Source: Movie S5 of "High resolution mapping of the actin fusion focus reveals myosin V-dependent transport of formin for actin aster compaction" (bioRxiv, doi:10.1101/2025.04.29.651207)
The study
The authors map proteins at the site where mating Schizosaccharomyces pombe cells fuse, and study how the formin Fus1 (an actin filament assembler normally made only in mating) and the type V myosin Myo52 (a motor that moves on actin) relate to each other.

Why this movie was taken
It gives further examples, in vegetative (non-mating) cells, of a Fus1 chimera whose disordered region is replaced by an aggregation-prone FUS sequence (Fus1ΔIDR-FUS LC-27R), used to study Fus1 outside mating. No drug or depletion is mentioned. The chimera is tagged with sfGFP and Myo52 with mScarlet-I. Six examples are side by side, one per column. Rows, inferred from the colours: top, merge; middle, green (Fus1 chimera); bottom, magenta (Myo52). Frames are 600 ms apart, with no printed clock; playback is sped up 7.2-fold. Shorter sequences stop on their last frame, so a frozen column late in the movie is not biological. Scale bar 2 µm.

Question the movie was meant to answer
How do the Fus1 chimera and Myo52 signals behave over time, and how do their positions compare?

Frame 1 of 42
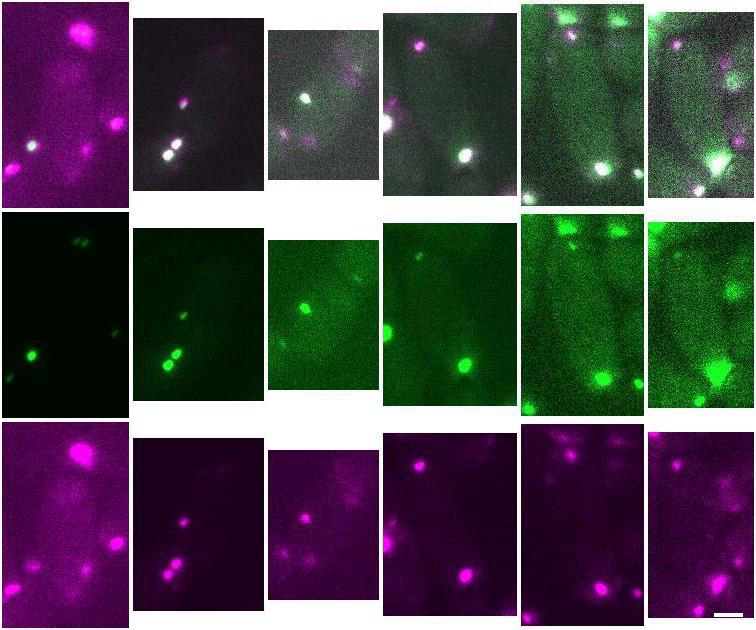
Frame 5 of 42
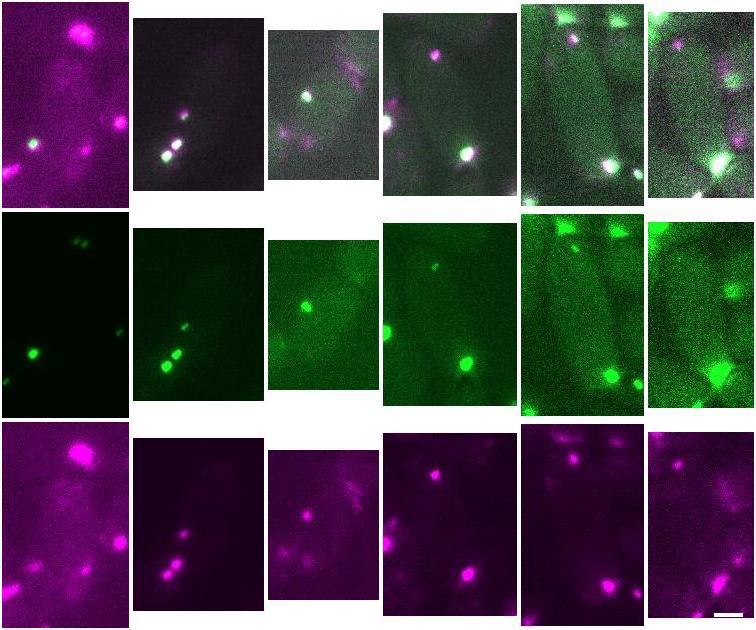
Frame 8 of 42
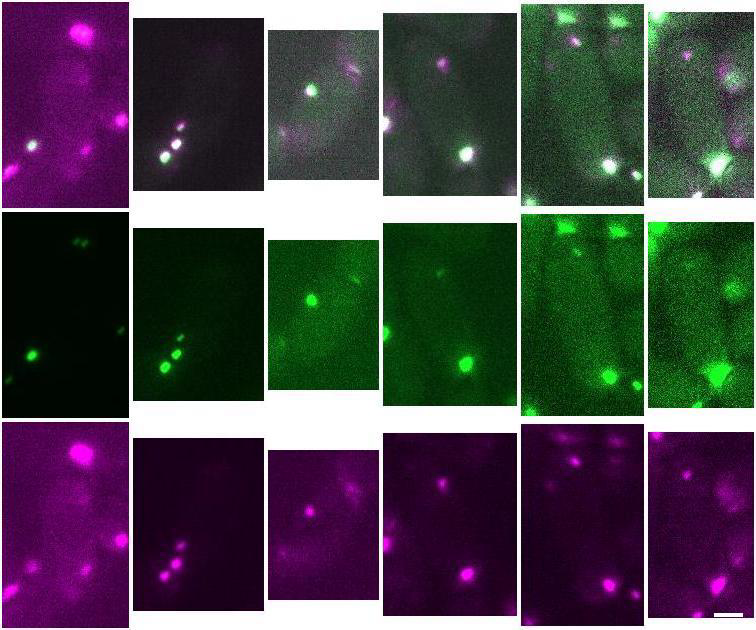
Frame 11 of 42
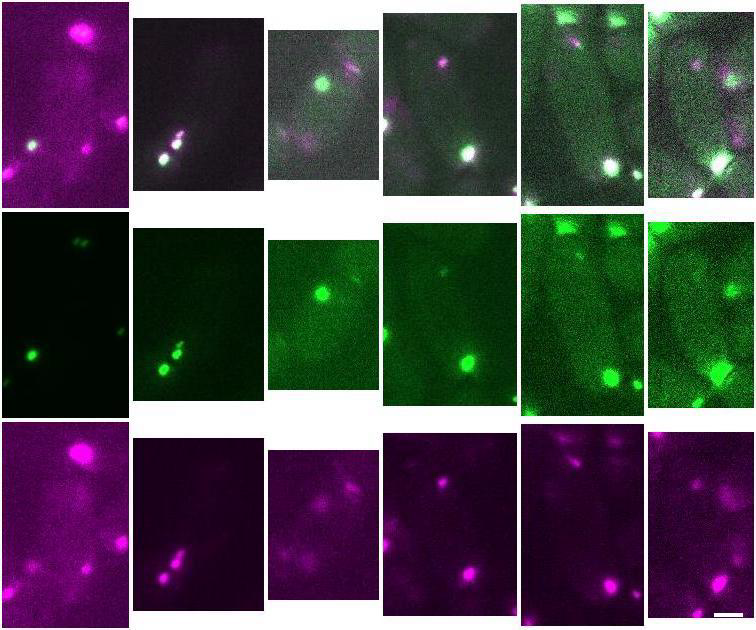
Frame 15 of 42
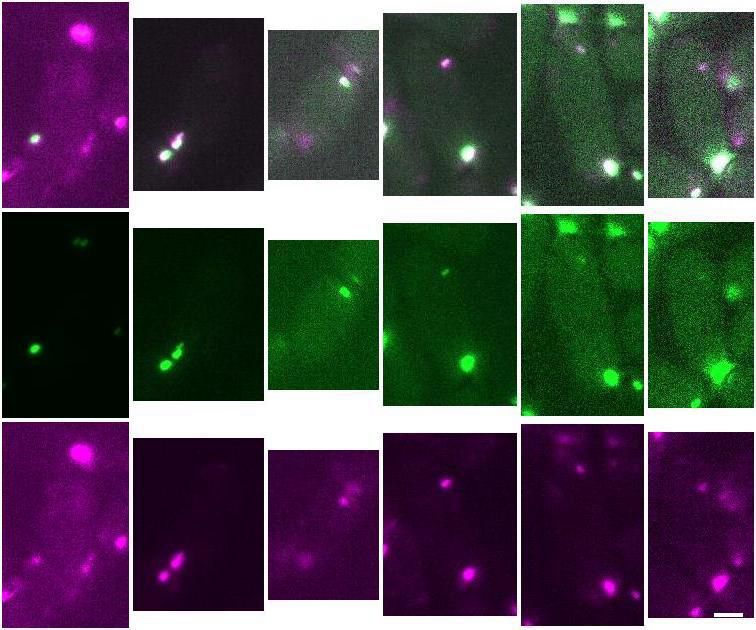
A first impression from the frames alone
A paired cluster travels out, pauses, then comes back close to its start with its motor still attached. Seen: the pair moves out about 2 µm, nearly stops for several seconds, then returns to within about 0.5 µm of its origin, more slowly, with both proteins. Known: Myo52 moves one way on a filament, so one motor on one fixed cable cannot produce both legs. Inference: the cluster may switch to a cable of opposite polarity, be carried by cable flow on one leg, or be pulled back by actin that it assembled itself and left anchored near its start. Return close to the origin makes a tether worth considering.

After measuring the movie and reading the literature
Formin–motor cluster goes out, pauses and returns
In one non-mating fission yeast cell, a small cluster carrying the formin Fus1 and its motor Myo52 ran about 2 µm from the cell end, paused for about ten seconds and came back in slower steps to near its start, the only one of 14 tracked clusters to do so; the cause was not tested.

What caused this movement was not tested and cannot be from these movies: the event has no actin marker, no depth stack and no Myo52 depletion. What is seen is one round trip, by 1 of 14 tracked clusters.

In the fourth example of Movie S5, a small cluster holding the Fus1 chimera and Myo52 leaves the upper cell end, travels about 2 µm in under 4 s, hovers for about 10 s, then returns to about 0.3-0.5 µm from its origin. Each colour, tracked separately, gives the same trip, and drift correction in all 42 frames leaves it standing (2.24 and 2.07 µm out, 0.3 µm at frame 35). It is one object: the start is empty while the cluster is away and no step exceeds 0.55 µm. Dimming of both colours early in the pause suggests some depth movement.

The return is stepped: about 0.45 µm/s, a near stop of 3 s, then about 0.26 µm/s. It lies on average 0.23-0.25 µm to the side of the outward path, little near the start and only about twice the jitter.

The other 13 interior clusters in Movies S4, S5, S8, S9 and S10 scored 0.20 µm or less for reversal. This comparison is limited: only 6 of 14 were followed for as many live frames as this return took, several columns freeze early, three edge tracks could not be judged, and the authors picked examples of linear runs. The frequency in cells is unknown.

The preferred inference (45%) is that the motor changed to filaments of opposite polarity. The source shows that such runs in general need actin, largely need Myo52, and can converge. The slow, interrupted return counts against a simple motor run. A strong rival (27%) is that the cluster walked out on a cable anchored at the far end and rode its flow back; average return speed fits flow, the first quick step fits less well. A tether or self-made actin (13%) is possible; return to a cell end, where cables gather, is weak support.

The paper scores only uninterrupted runs and its Figure 5 kymographs show no reversal. The nearest paper opened, PMC2605553, describes For3 formin dots riding cable flow one way. Left as new is a single round trip of an artificial formin cluster with its motor attached. I rate it as a new case of known kinds of motion. Imaging cluster and actin together in depth, with and without Myo52, is the missing test.

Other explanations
(a) The motor walks out on a cable anchored at the far end, stalls, and that cable's flow carries the cluster back: about 27%. For: one moving cable gives both legs; return averages 0.2 µm/s, in the range of cable flow; For3 dots are reported to follow flow passively. Against: first return step 0.42-0.47 µm/s is quick for flow; stepped speed; sideways shift. Flow from the upper end cannot give the return. Untested. (b) Tether to actin left at the start, or push by actin the cluster assembles: about 13%. For: it settles near the start (SD 0.03-0.05 µm, frames 35-39); the authors raise Fus1-powered motion, and some runs remain after Myo52 depletion. Against: the start is at the cell end, where cables gather; no smooth elastic recoil. Untested. (c) Passive wandering or depth movement seen in one plane: about 12%. For: wide-field imaging, dimming at frames 7-10. Against: directed legs of 1.5-2 µm against jitter of 0.14 µm. (d) Two clusters swapping, or cell movement: about 3%; tested and against.

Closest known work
Nearest: PMC2605553 (passages read): For3 formin dots leave the tip and passively follow cable flow. Same: a formin carried on cables in vegetative fission yeast. Different: one direction, no myosin V on the dot, no return. Also PMC3386988 (passages read): Myo52 carries exocyst dots to cell tips at about 1.2 µm/s; same motor and tracks, no reversal in the passages read. PMC3953408 (passages read): mitochondria turn around on circular actin bundles in root hairs. PMC5461480 (passages read; abstract): myosin Va teams go straight, turn or terminate at crossings in vitro. Seen in search only: PMC5409535, PMC9671092. Left as new: one round trip by one artificial formin cluster with its motor still on it. Older Myo52 tracking papers did not come up in the searches and were not read.

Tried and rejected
Rejected after measurement: focal swap, drift, cell movement, frozen frames. Rejected by argument: flow from the upper end as sole cause (wrong direction for the return, slower than the outward run); return to the start as proof of a tether. Went against my first wording: the sideways shift is 0.23-0.25 µm on average after drift correction, not 0.2-0.4 throughout; other columns freeze at frames 22-40, so the comparison set is thinner than first stated; three edge tracks I had called spurious are simply not judgeable. Green-magenta offsets of about 0.2 µm or less were not interpreted, as colour shift and any delay between exposures could cause them.

